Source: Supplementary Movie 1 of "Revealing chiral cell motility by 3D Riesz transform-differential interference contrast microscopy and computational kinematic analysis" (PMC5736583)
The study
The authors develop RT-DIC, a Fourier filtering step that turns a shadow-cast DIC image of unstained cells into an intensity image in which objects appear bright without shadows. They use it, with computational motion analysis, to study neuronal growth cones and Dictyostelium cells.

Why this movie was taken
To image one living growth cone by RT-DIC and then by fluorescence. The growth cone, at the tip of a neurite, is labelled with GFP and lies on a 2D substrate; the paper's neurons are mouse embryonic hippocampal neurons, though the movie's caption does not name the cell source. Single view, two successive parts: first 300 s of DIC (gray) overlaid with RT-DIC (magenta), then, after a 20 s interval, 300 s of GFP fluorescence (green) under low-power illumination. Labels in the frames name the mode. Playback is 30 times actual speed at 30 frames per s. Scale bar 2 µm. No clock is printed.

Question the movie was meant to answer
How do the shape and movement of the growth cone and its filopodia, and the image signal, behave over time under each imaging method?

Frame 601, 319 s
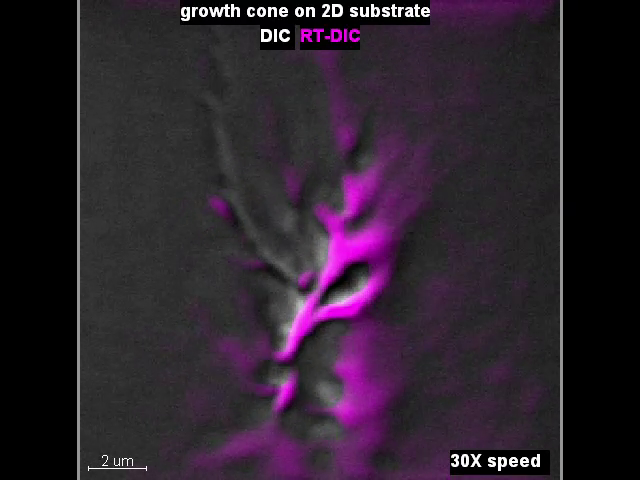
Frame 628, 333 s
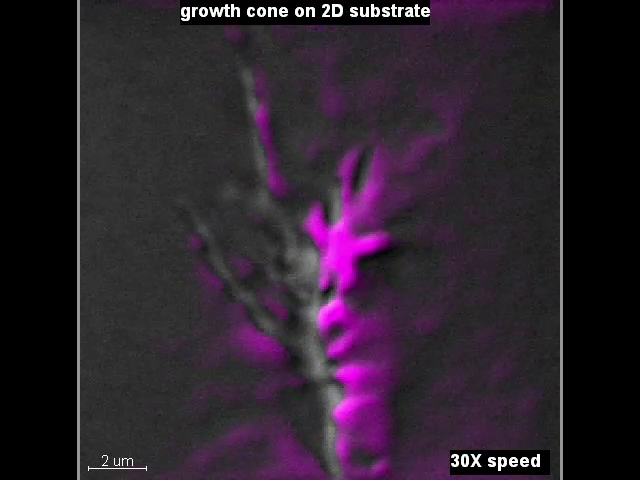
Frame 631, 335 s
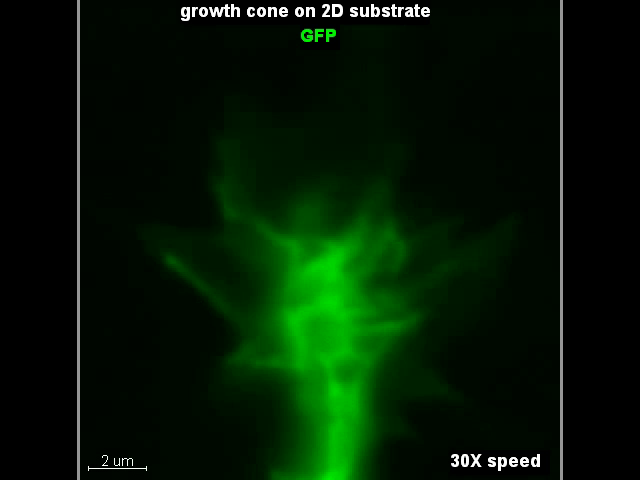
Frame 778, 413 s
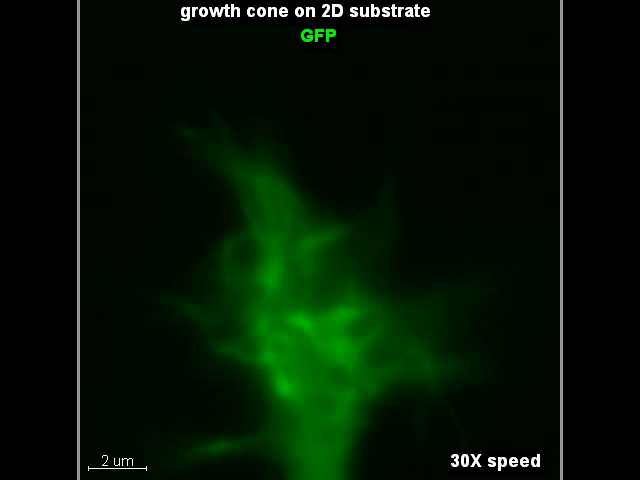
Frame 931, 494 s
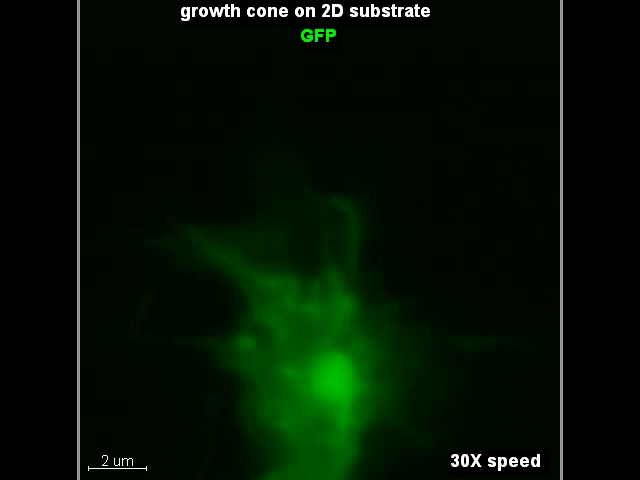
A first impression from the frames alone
A GFP-rimmed ring about 1 µm across forms on the lobe's flank at retraction onset, then opens into a notch. Seen: a faint loop bulges from the lobe's edge at 407-413 s, is a nearly complete ring with a weak-GFP centre at 425-443 s, and is a notch under the lobe by 460 s. The notes do not describe it. Inference: a short filopodium may loop back and touch the lobe, a ruffle may curl into a cup, or it may be a large uncoated endocytic structure. Established: growth cone collapse in other systems can involve macropinocytosis-like membrane uptake, so a cup when surface area must shrink would be meaningful. Opening into a notch favours a looped process or failed cup over a sealed vesicle.

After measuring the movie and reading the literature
Ring-like gap on a shrinking growth cone
As one nerve growth cone shrank under fluorescent light, a thin arc joined to its side and outlined a dark gap about 0.7 micrometres wide that looked like a ring for some 20-40 seconds and later became an open notch; how the arc formed could not be settled.

Growth cones explore with thin spikes and sheets, and draw them in when they collapse. Here one GFP-filled growth cone retracts during 300 s of fluorescence imaging. The first reader saw a ring form and reopen on its side and offered a looped filopodium, a curled ruffle or an endocytic structure.

What failed comes first. A looped filopodium should show the spike sweeping inward into the arc. It did not: the spike leaned outward until about 402 s, then disappeared, and an arc appeared first at the top, near the lobe, before its left wall joined by 413 s. A very fast fold could hide between frames and compression blocks, but so could a second process or a sheet. Contact, depth and membrane cannot be tested: the image is wide-field and the label cytosolic.

The ring itself is real, as one event in one growth cone. A walled-off pocket is found in 15 of 15 kept frames from 407 to 429 s and in 7 of the next 11, to 446 s. It is about 0.7 µm across and at best 16% dimmer than its lowest wall. It travels with the lobe. Its inner wall is simply the lobe edge. Opening is slower than described: it is plainly continuous with the outside only by about 483-498 s.

The place of the pocket favours an ordinary gap. At 389-399 s a dark bay, open to the outside, already lay there between spike and lobe, and the flood-fill finds no enclosed pocket until 407 s. I therefore infer outside space fenced off by thin process(es), about 72%, without choosing firmly between one folded spike and two meeting or overlapping. A cup-like veil remains possible, about 20%: the pocket's interior brightened while the whole field bleached, though blur from the nearby lobe would also do this. A vacuole is unlikely but not excluded.

Such gaps are not special. The GFP part holds 25 lasting enclosed basins; gaps between processes appear in this growth cone's DIC part, before GFP imaging, and in one other growth cone, in Movie 3. A light-induced cause is untested.

The paper reports collapse under fluorescence but shows only 0, 150 and 300 s, missing the ring. Filopodia touching, fusing with or collapsing onto the growth cone and folding during collapse are published. What remains is the time course of one gap. A membrane dye, fluid dextran and z-stacks would separate fold, overlap and cup.

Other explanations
1) Veil or ruffle curling into a cup that never seals (about 20%). For: weak GFP web in the bay before the ring (15, 22); core brightens (40); arc first appears at the top and fills in downwards (40), as a sheet edge might. Against: a narrow spike precedes it; no evidence of depth.
2) Large vacuole or macropinosome (about 6%). For: growth cone vacuoles 0.5-1.25 µm with visible lumen, continuous with the plasma membrane (PMC3337222). Against: peripheral flank, dark bay open to outside beforehand, no membrane or fluid marker.
3) Display, focus or compression artefact (about 2%). Against: 15 of 15 consecutive kept frames, co-movement with the lobe (16). Compression does affect the exact joining sequence at f754-763.
The two fencing variants, single fold (45%) and two processes (27%), are weighed under best explanation; neither is excluded.

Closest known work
Nearest, opened: PMC3337222: in growth cones, detached filopodia collapse onto the body (contact-triggered retrieval in 55% of growth cones), 35 filopodial fusions in 20 growth cones, lamellae fuse near filopodial bases; vacuoles 0.5-1.25 µm open to the surface. Same: self-contact of processes and size. Differs: membrane dye and DIC during outgrowth; no flank ring opening to a notch in the passages read.
PMC3705140, opened (17, 35, 39): NG108-15 growth cones; filopodia move laterally and fold towards the centre in 'fold collapse'. Differs: F-actin label, cell line, body not retracting.
PMC8960877, opened (26): filopodia bend, buckle and coil by twist. Differs: not growth cone collapse.
PMC6576535 (Dailey and Bridgman 1993): tried, not in the open collection (38), not read.
Left as new: only the time course of one such gap in a retracting, GFP-filled growth cone.

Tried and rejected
Single-spike fold as a tracked fact: rejected; a check shows the spike leaning outward, then an arc appearing from the top within a few kept frames. Uniqueness: rejected; 25 enclosed basins lasted at least 12 kept frames in the GFP part, many of them inside the bright core, so an enclosed dark spot is not rare. Centre-surround tracker: positive before the ring existed and drawn towards the bright lobe, so its closure and wall-angle values are not used. Late hook as a proof of curling: withdrawn; it may be two filopodia joined at their tips. Bleaching as cause: field mean falls smoothly 37.9 to 11.8 while pocket depth rises then falls. A check gave no output; a check failed part-way and was redone as a check.

